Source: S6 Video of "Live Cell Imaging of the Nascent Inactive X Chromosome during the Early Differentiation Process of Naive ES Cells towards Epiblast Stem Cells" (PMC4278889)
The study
The authors shift female (XX) mouse ES cells from 2i plus LIF medium to FGF4 plus Activin A, which drives them towards epiblast-like cells, and study the start of X chromosome inactivation in living cells.

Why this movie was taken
It follows individual differentiating cells of the transgenic line Z8.1, which expresses the Polycomb PRC2 protein Ezh2 fused to the fluorescent protein Venus. The label is nuclear; local accumulations of it mark nascent inactive X chromosome territories. In these experiments labelled cells were mixed 1 to 3 with non-fluorescent parental cells. Single greyscale panel: wide-field Venus fluorescence, apparently maximum projections of Z-stacks (10 planes, 1.2 µm apart, 40× objective), acquired every 12 min. The printed clock is hours:minutes from the start of the sequence, 00:00 to 10:35; the differentiation time at the start is not stated. No scale bar is visible. The "wondershare" mark is a software watermark.

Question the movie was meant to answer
How does the distribution of Ezh2-Venus within nuclei behave over time and in relation to cell division?

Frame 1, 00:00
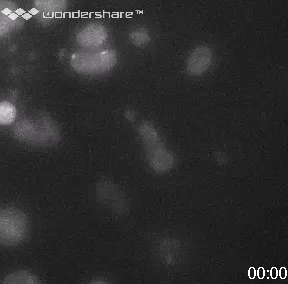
These are female mouse ES cells leaving naive pluripotency under FGF4 and Activin A, a transition in which each XX cell normally silences one of its two X chromosomes. From other work, Xist RNA spreads in cis along the chosen X, and Polycomb complexes gather there. Among them is PRC2, whose catalytic subunit Ezh2 deposits H3K27me3. Ezh2-Venus therefore reports two pools: protein spread through the nucleoplasm, and protein concentrated on a nascent inactive X. Following single cells should show when that concentration arises, how stable it is, and whether it survives mitosis and reappears in both daughters.

At the start, most labelled nuclei hold Ezh2-Venus diffusely, with no clear territory, so they have either not begun X inactivation or not yet gathered enough Ezh2 to resolve. The exception is the broad nuclear profile in the upper cluster, which carries two compact accumulations near its periphery, one toward each end. Its signal is continuous from end to end without a cleft, so it is probably one stretched nucleus with two foci, although two overlapping nuclei with one each cannot be excluded. Nuclear brightness varies widely, probably through differences in expression and focal depth. The small, intense, round body at the left edge may be a rounded mitotic or dying cell. Unlabelled parental cells probably occupy some of the dark space.

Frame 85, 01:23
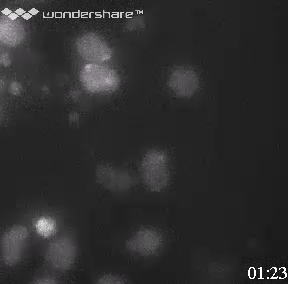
The nascent inactive X domains persist as the cells move: Ezh2-Venus stays concentrated in both accumulations of the bright nucleus in the upper cluster throughout these 83 minutes, at roughly 1.3 to 1.8 times the level of the surrounding nucleoplasm. That nucleus contracts from a broad profile to a nearly round one within the first hour, then widens again, while both foci stay near its edge and shift position with it. This is how one deformable nucleus with two foci would behave, although overlap in the projection remains possible. Two foci could mean that both X chromosomes are recruiting PRC2, or that the cell is tetraploid; the label alone cannot tell.

The nucleus above it carries a focus at its margin, seen repeatedly and too faint to call at the start. Persistence probably reflects continued PRC2 recruitment to Xist-coated chromatin, even if individual Ezh2 molecules exchange. Most other nuclei remain diffuse while moving and changing shape, and no division can be followed clearly yet.

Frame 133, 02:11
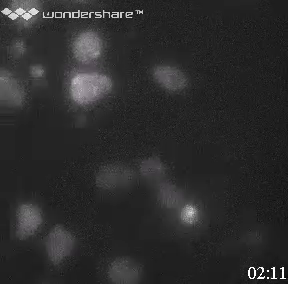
The nascent inactive X domains keep their Ezh2-Venus while the nuclei around them deform. The nucleus with two foci holds both through 01:47. By 02:11 it has a notched outline and its foci are harder to separate, which may be rotation or lost focus rather than PRC2 release. Its upper neighbour keeps its single marginal focus to 01:59, with only a faint trace at 02:11.

In the central pair, the brighter nucleus shows a small focus near its upper edge at 01:36 and 01:47, possibly a territory just becoming resolvable. It then stretches and looks like two dim, linked lobes by 02:11. Without a seen condensed or rounded stage, I would not call this division; squeezing during migration or two overlapping nuclei sliding apart fits as well.

The intense small bodies appear, vanish or lie far away between consecutive acquisitions, so they are probably loose dying cells or fragments, making my earlier mitotic reading unlikely.

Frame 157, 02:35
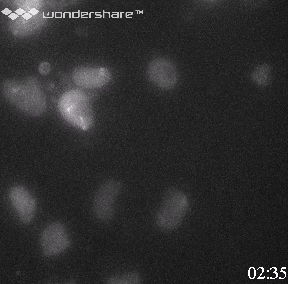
The Ezh2-Venus domains outlast the reshaping of their nuclei, so the blurred foci at 02:11 probably reflected poor resolution rather than PRC2 release. In the brightest nucleus, both foci are distinct again at 02:23. By 02:35, as the nucleus draws out into a taper, one lies near its side and the other extends into the narrow tip. The upper neighbour turns from upright to lying flat within one 12-minute step, and its domain goes from the lower end to the far end, as expected if Ezh2 stays bound to a chromosome territory carried by the nucleus. At 02:23 that domain resolves into two close puncta, so it may be one territory in two parts or two adjacent ones. The nucleus to their left shows a focus near its outer edge at 02:23 and 02:35, probably another territory, newly formed or newly in view.

The two linked lobes in the central pair become one oval nucleus by 02:35, with a brighter patch at one edge. This argues against division and favours a nucleus stretched during migration, then recoiling, although one lobe could have left the focal range.

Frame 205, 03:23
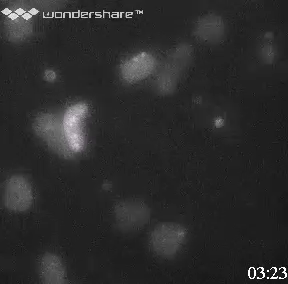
Migration is now pulling the upper cluster apart, and the Ezh2-Venus domains travel with their nuclei. The upper neighbour moves away from the brightest nucleus, drawn into a trailing taper by 02:59, then rounds up by 03:12. Its domain stays at the margin and is seen as two adjacent puncta at 02:48, 03:12 and 03:23, so the doubling is a lasting feature.

The two-focus nucleus bends into a crescent and by 03:23 is a narrow bean, with concentrated Ezh2 still near its middle and at one end. The bar resembles a metaphase plate, but it arises by gradual bending and retains internal foci, so I favour a deformed interphase nucleus. Its dim neighbour presses against or overlaps its convex side, so crowding or traction probably shapes it. That dim cell has a domain of its own: the focus suspected at 02:35 is distinct from 02:48 to 03:12, then lost from view as the bright nucleus overlaps it.

The central nucleus that recoiled from two lobes remains single, further weakening division. Its edge patch persists as a small focus through 03:23, strengthening the case for a nascent inactive X.

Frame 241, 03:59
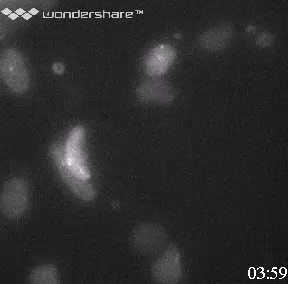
The bright two-focus nucleus stays in interphase and keeps being drawn out, which weakens the metaphase-plate alternative. Over 36 minutes it lengthens into a bent spindle without separating into two plates, still with Ezh2-Venus concentrated at its convex bend and, less sharply by 03:59, toward its lower tip. Its dim neighbour stretches alongside and extends past that tip, so the two cells are probably elongating along a shared path or pulling on each other. The bright nucleus overlaps it so closely that its own domain cannot be followed.

The former upper neighbour stretches by 03:35, then becomes compact again. Its two Ezh2 puncta persist as the nucleus reorients, both marginal to 03:47; by 03:59 one appears further inside and slightly farther from its partner, probably because the nucleus has rotated.

A nucleus at the upper left, blurred at 03:23, now shows one small focus through 03:59. Because the focus appeared as the nucleus sharpened, the territory probably came into view rather than formed now. In the lower pair, the edge focus persists through 03:47 and blurs into a marginal streak by 03:59. No division is visible, so inheritance remains untested.

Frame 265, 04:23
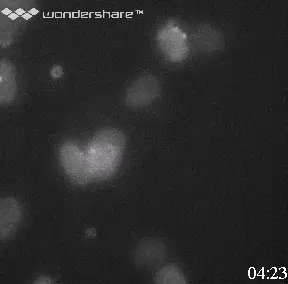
The bright nucleus has relaxed from its stretched state without dividing, which makes the metaphase-plate reading very unlikely. By 04:12 it has swung round and shortened into a bean, with Ezh2-Venus still concentrated near its lower edge and at one end. By 04:23 the pair forms two broad, abutting lobes, probably the re-spread bright nucleus beside its dim neighbour, which also rounds up. Its overall dimming fits flattening rather than Ezh2 loss. Only one weak focus remains, near the cleft; rotation or defocus could hide the other, and overlap blurs the boundary, so PRC2 release cannot be inferred.

The former upper neighbour leaves its dim companion and nears another dim nucleus. It keeps its two marginal puncta at 04:12 and 04:23, close together as before: either two Ezh2-rich territories side by side or one territory resolved into parts.

The upper-left nucleus keeps its focus to 04:12 and is then partly out of view, supporting a stable domain. In the lower pair the edge focus is faint at 04:12 and not seen at 04:23.

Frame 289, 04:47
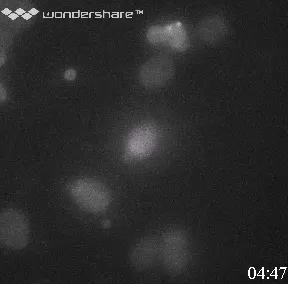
The bright nucleus may now be entering mitosis: it rounds by 04:35, then by 04:47 loses its crisp outline, its Ezh2-Venus fading gradually from a bright centre into a haze. The haze could mean the nuclear envelope has broken down, releasing unbound Ezh2 into the cytoplasm while some stays with condensing chromatin. A cell that has rounded up and drifted out of focus, or one that is dying, could look similar, and no plate or separating chromosomes are visible. Neither territory can now be resolved, so whether PRC2 remains on the X chromosomes is open. Its dim neighbour separates as an oval, confirming that the two lobes at 04:23 were two cells, but the focus it carried earlier is no longer evident.

The former upper neighbour pinches into two unequal lobes by 04:47, yet keeps marginal puncta, at least one on the larger lobe and another near the waist. With no condensed stage seen, squeezing during migration is likelier than division, and the puncta's persistence strengthens the case for stable Ezh2-rich domains.

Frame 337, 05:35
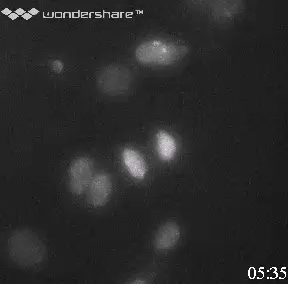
Three cells appear to have divided, the first good evidence of mitosis in this movie, and each had carried Ezh2-rich domains earlier. The bright cell compacts by 04:59, then yields two compact, intense nuclei by 05:24, which lie farther apart by 05:35. A faint body beside it at 04:59 may be the second chromosome set out of focus, so separation could have begun before 05:24. Its dim neighbour becomes two small bodies between 04:47 and 04:59, and these enlarge and come to abut, so it was probably already in or entering mitosis at 04:47. In the lower pair, the nucleus that had an edge focus is broad and blurred at 04:47 and is replaced from 04:59 by two small, equally bright bodies, one soon leaving the field.

The haze around the bright cell clears as its daughters brighten, consistent with nuclear re-import of Ezh2-Venus and compact chromatin. No daughter yet holds a clear territory throughout; one bright daughter has a denser patch at 05:24. The X-linked enrichment may have dispersed in mitosis, or be masked by dense chromatin, so inheritance remains unresolved.

The former upper neighbour relaxes into one elongated nucleus, confirming it was squeezed, not dividing, and its two sharp foci persist.

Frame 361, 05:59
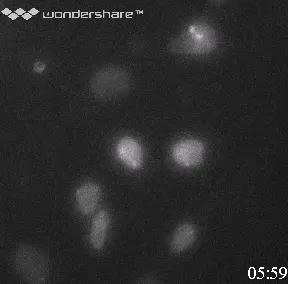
The bright cell's two daughters are leaving mitosis and rebuilding interphase nuclei. They stay compact at 05:47, then by 05:59 broaden, dim and lie farther apart, as expected if decondensing chromatin and nuclear growth spread Ezh2-Venus through a larger volume, though slight defocus may add to the dimming. The left daughter has a diffuse brighter patch on one flank at both acquisitions and another at its lower tip by 05:59, and the right a weak one at its lower edge. These could be PRC2 gathering again on the X, but they are faint, so inheritance stays open. The dim sisters slide from side by side to end to end without a clear territory. The daughter left in view from the lower pair shows a faint marginal spot, as its mother did.

The former upper neighbour stretches into a long bar at 05:47, and the spacing of its Ezh2 foci doubles within one acquisition; it then gathers at the bar's far end by 05:59, leaving a faint tail, with the foci back to their usual closeness. This fits a nucleus pulled along during migration. The foci can therefore be drawn apart, so they are joined by flexible chromatin or are separate territories; whether they are two X chromosomes or parts of one remains unclear.

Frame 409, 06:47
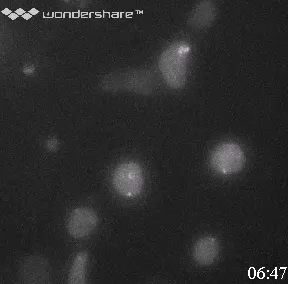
Both daughters of the bright cell now carry Ezh2-rich domains, so the enrichment has reappeared in the two nuclei after division. The edge patches seen at 05:59 recur at each nucleus's lower margin and are distinct by 06:24, about an hour after the compact daughters were first clear. The left daughter also keeps a softer inner patch through 06:47, perhaps the counterpart of the mother's second focus, while the right shows only one.

The two other divisions agree. The lower dim sister has one focus near its upper end at 06:36 and 06:47, its sister a fainter marginal spot, and the lower-pair daughter keeps a marginal focus from 06:11: one each, as in their mothers. In other work, Xist leaves the inactive X in mitosis while H3K27me3 stays (PMC12431858), and Ezh2 itself was found on Xist-coated metaphase chromosomes in ES cells (PMC449785). This label cannot distinguish renewed recruitment from Ezh2 retained and masked by compact chromatin.

The former upper neighbour elongates and broadens again; its foci almost merge by 06:47, leaving one or two X chromosomes possible. They now reach about twice the nucleoplasmic level, against about 1.5 times at 04:12, so PRC2 is accumulating on that chromatin.

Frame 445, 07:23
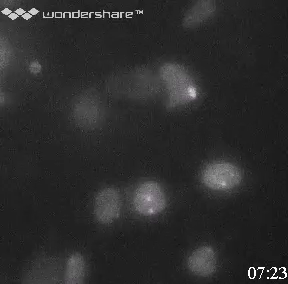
The two daughters are now settled in interphase and their Ezh2-rich domains are strengthening, about two hours after they first appeared as compact nuclei. In the left daughter the softer inner patch sharpens into a second distinct focus, while the marginal one persists through every acquisition as the nucleus elongates and rounds. Their wide spacing, like that in the mother, favours two separate PRC2-recruiting chromosomes, though the label cannot prove that both are X. The right daughter flattens into an oval and keeps one clear focus near its lower margin, which rises from about 1.4 to 1.6 times its nucleoplasm while the nucleoplasm itself holds steady. That favours PRC2 being gathered progressively after division. Its second domain could be overlapped, slower to regain PRC2 or lost, so the daughters are not yet demonstrably equivalent.

In the former upper neighbour, the paired foci resolve again at 06:59 and 07:12, then nearly merge by 07:23. They move together from its upper edge to its lower flank, probably by nuclear rotation. Their repeated close pairing now makes one X territory in two parts somewhat more plausible, but two neighbouring Xs remain possible.

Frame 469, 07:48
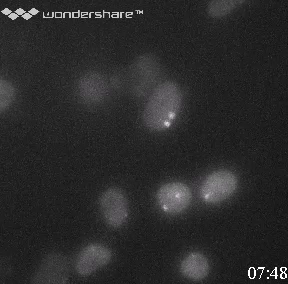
The Ezh2-rich domains hold through another 25 minutes of movement, and the two daughters still differ in how many they show. The left daughter migrates toward its sister with both foci sharp, one inside and one at the margin, which shifts from the bottom of the nucleus to its lower left. The right daughter turns in a similar way, bringing its single focus to the side facing its sister. No second focus can be made out as this nucleus reorients, so chance overlap becomes a less likely explanation. Slower PRC2 recruitment, unequal inheritance or a domain too weak to resolve all remain possible.

The former upper neighbour's foci fuse into one spot at 07:35, then resolve into two similar puncta by 07:48 as the nucleus moves past its dim neighbour and its diffuse signal weakens slightly. The merging therefore reflects viewing angle or flexible chromatin, not loss of a domain. At nearly three times the nucleoplasmic level, they are now the strongest domains among the nuclei followed here. Two neighbouring Xs, or one X territory in two parts, would both fit.

The upper dim sister has a small focus at its margin by 07:48, and the daughter from the lower pair keeps its own, so both still match their single-focus mothers.

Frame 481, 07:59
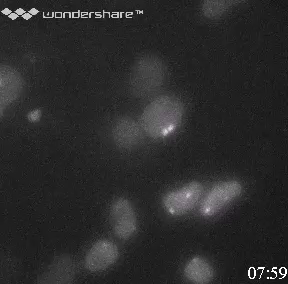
The two sisters have met and are deforming together while their Ezh2-rich domains stay in place. In this single acquisition step both nuclei change from round or broadly oval to elongated and lie nearly parallel, almost touching, which probably reflects contact or shared traction as the cells migrate. The left daughter's two foci remain well separated, one inside the nucleus and one at its lower margin, while the right daughter still shows one clear focus at its lower end. That focus looks crisper, but narrowing or better focus could explain this without extra PRC2 recruitment. A trace of signal on the right daughter's flank, about a fifth above its nucleoplasm, is too weak to call a second domain, so whether the sisters truly differ is unsettled.

The former upper neighbour rounds up, and its two puncta draw into a short, nearly continuous streak at the lower edge, again moving together. A dim, diffuse nucleus now abuts it, perhaps the one previously to its left. A nucleus entering from the left edge carries a possible focus, but it is cut off by the frame.

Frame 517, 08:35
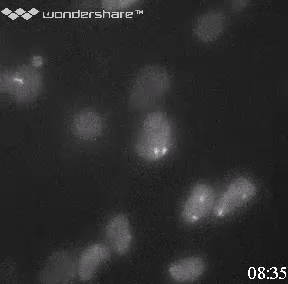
The right daughter now shows a second Ezh2-rich domain, so both sisters match their mother's two foci, about three hours after they first appeared as compact nuclei. The new focus is faint on the far flank of the right daughter at 08:11 and persists through 08:35, well apart from the one at its lower end. This corrects my leaning towards a real asymmetry: the domain was there but unresolved, or regained PRC2 more slowly. Since the nucleus also stretches and bends, better viewing could explain its appearance. Two widely spaced foci in both daughters make chance clumping unlikely and fit two PRC2-recruiting chromosomes passed on to each.

The former upper neighbour goes from round to oval to an upright pear while its puncta stay paired at the lower edge. A faint patch across the nucleus at 08:23 does not recur.

The nucleus entering at the left carries a definite, elongated domain, two linked spots at 08:23 and a streak by 08:35, so a single territory can apparently look divided.

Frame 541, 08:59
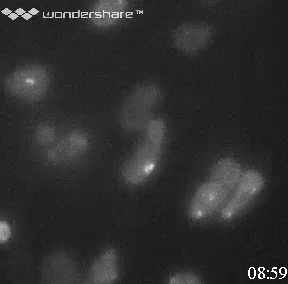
The Ezh2-rich domains survive another round of nuclear deformation, with no sign of a new division among the followed cells. The former upper neighbour is drawn from a pear into a bent club with a narrow neck, probably by migration or traction. Its puncta swing from the lower edge to the flank and close up into one bright body by 08:59, about three times the nucleoplasmic level. Both stay inside the broad end while the nucleus stretches, which fits one X territory in two parts. Since they were drawn apart when this nucleus formed a bar at 05:47, two adjacent Xs that happen to lie in the unstretched end would also fit.

The sisters stay parallel, and the left one keeps both foci. The right keeps its lower focus and a weak spot at the far end, modest support for its second domain. A dim, diffuse lobe now lies against them, probably another migrating cell, though an extension of the left nucleus is possible.

The nucleus from the left edge is now fully in view with one domain, compacting from a streak to a spot, as a single nascent inactive X would look.

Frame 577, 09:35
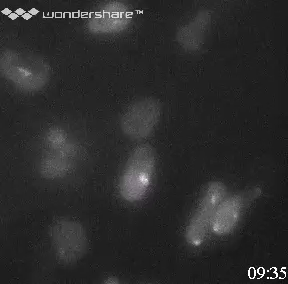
The paired Ezh2-rich domains in both sisters behave as separate chromosome territories carried by a deformable nucleus. As the left daughter stretches from an oval into a long, narrow body, its two foci move to opposite ends and their spacing more than doubles by 09:35. This strengthens the case for two independent PRC2-recruiting chromosomes. The former upper neighbour's puncta stay clustered through its club shape and its shortening to an oval, although they too spread apart when it was a bar at 05:47, so the contrast is one of degree. By 09:12 the dim lobe I took for another cell is continuous with the left daughter, so it was probably part of that nucleus.

The right daughter does the reverse: a rod at 09:12, it gathers into an oval by 09:24, leaving a thin faint tail, probably the trailing end of a migrating nucleus. Its second focus is now clear on the flank at 09:24 and 09:35, so both sisters securely match their mother.

The single-domain nucleus at upper left spreads its spot back into a streak as it elongates. A dim nucleus at lower left shows a faint marginal spot from 09:12, possibly a weak domain coming into view as the nucleus enters the field.

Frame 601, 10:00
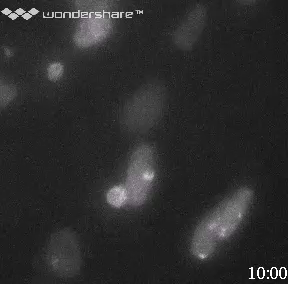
All four Ezh2-rich domains of the two sisters are still present as the cells pull alongside each other, so the enrichment has lasted more than four hours since they appeared as compact nuclei. The left daughter's upper focus is hard to see at 09:47, then a spot lies nearer the middle of the pair by 10:00. This is probably the same territory carried inward as the stretched nucleus recoils, although close contact makes its ownership less certain. The right daughter keeps both foci while its body lengthens and its thin tail is taken up, as expected if its trailing end is catching up.

The former upper neighbour rounds up, resolving its cluster into adjacent puncta, then elongates with them nearly merged, again close together. The intense sphere touching it at 10:00 is probably a loose dying cell rather than a daughter, because the nucleus shows no condensed stage.

The dim nucleus at lower left keeps the marginal spot it has shown since 09:12, so this is probably a weak domain rather than noise.

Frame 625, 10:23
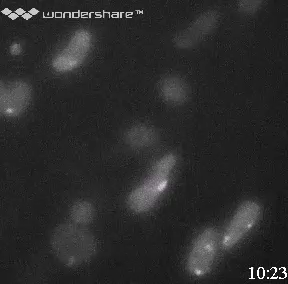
The sisters pull apart, which settles whose Ezh2-rich domains are whose: by 10:23 the left daughter has one focus inside and one at its lower margin, and the right daughter has one at its near tip and one on its flank. The ambiguous spot at 10:00 was therefore the left daughter's carried inward, and both cells have kept two probable PRC2-recruiting territories since division.

A dim, diffuse cell above the former upper neighbour has probably divided. Its broad, hazy body becomes two smaller, rounder ones by 10:12, and these lie farther apart by 10:23. Neither shows a domain. No condensed plate is seen, so two overlapping nuclei separating remains possible.

The former upper neighbour stretches and its puncta merge into one elongated body, again moving as a unit. The intense sphere leaves it by 10:12, supporting an unrelated, loose cell. The dim nucleus at lower left rounds and keeps its faint marginal spot, strengthening the case for a weak domain.

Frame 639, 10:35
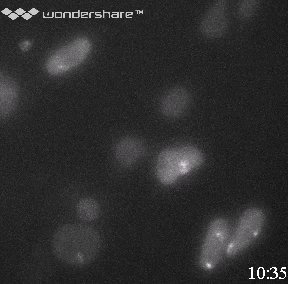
The Ezh2-rich domains last to the end of the sequence: the two sisters slide side by side again, and each keeps two well-separated foci, about five hours after they first appeared as compact nuclei. All four now stand about 1.7 to 2.4 times above nucleoplasm, more than the mother's foci did. This division therefore shows the mother's two-domain pattern lost from view around mitosis, restored in both daughters and then strengthened, while the dim sisters and the lower-pair daughter regained the single focus of their mothers. That fits Xist or H3K27me3 guiding PRC2 back, but the label shows neither, nor whether both domains are X chromosomes or the cell is tetraploid.

The former upper neighbour recoils from a long body into a broad wedge, and its merged streak opens into a tight group of puncta that stays together. One subdivided territory and two adjacent Xs both remain possible.

The two dim bodies above it move farther apart, still diffuse, modestly supporting a division. The dim lower-left nucleus retains its weak marginal domain. The nucleus at the left edge moves partly out of view, so its missing focus does not indicate PRC2 loss.

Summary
From other work, Xist RNA coats one X chromosome in differentiating female cells and PRC2 gathers there, so local Ezh2-Venus enrichment marks a nascent inactive X. Most labelled nuclei here stay diffuse; a few carry compact domains. A bright nucleus has two at 00:00 and keeps them through repeated bending and stretching, with both still evident at 04:12. It loses its crisp outline by 04:47, when the domains can no longer be resolved, and yields two compact nuclei by 05:24. As these re-expand, domains are distinct in both by 06:24. The left daughter's second sharpens by 07:23 and the right's emerges by 08:11–08:35; both sisters keep two to 10:35. Two dimmer cells, each with one domain beforehand, also appear to divide around 04:59, and their daughters regain one each. A neighbouring nucleus that does not divide holds paired puncta, which rise from about 1.5 to 3 times nucleoplasm between 03:12 and 08:59. A lower-left nucleus shows a weak marginal spot from 09:12. The domains therefore behave as persistent chromosome territories that gain PRC2 over hours and reappear after mitosis.

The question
The movie answers this largely. In interphase, Ezh2-Venus domains persist for hours and travel with their nuclei (00:00–04:12 in the mother, 08:35–10:35 in the daughters). Around division they disappear from view (04:47–05:35), then return in the number their mother had: two in each bright sister (06:24–08:35), one in each dim sister and in the lower-pair daughter that stays in view (06:11–08:47). The returning domains strengthen over one to four hours, which favours gradual PRC2 recruitment. No metaphase plate is seen, so dispersal from mitotic chromosomes cannot be separated from masking or defocus. Initial formation is less clear: new spots could also be territories coming into view. One dim cell without a domain probably divides at 10:00–10:12 and its daughters show none, so division alone probably does not create them.

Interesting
1. Two well-separated domains occur in the mother and both daughters, whereas the two dimmer dividing cells pass on one. Both X chromosomes may recruit PRC2, or the bright lineage may be tetraploid; in another mouse line, diploid and tetraploid female cells carry one or two inactive Xs (PMC7926250). I am confident of the numbers, not of the identity. Xist RNA FISH with X and autosome DNA FISH on the same tracked cells would decide.

2. In one undivided nucleus, Ezh2 signal concentrated in the puncta rises about threefold between 03:12 and 08:59 while its nucleoplasm stays roughly level, so a domain can grow within a single interphase. Confidence is fairly high, though nuclear flattening and focus add noise. Confocal stacks with a live Xist label would show whether PRC2 follows Xist spreading.

3. Those puncta repeatedly merge and separate yet usually lie close together (06:47, 08:35, 10:35); their spacing doubles once, when the nucleus is stretched at 05:47. They could be one flexible, subdivided X territory or two adjacent Xs, and I cannot choose. X-chromosome paint and three-dimensional super-resolution imaging would distinguish them.

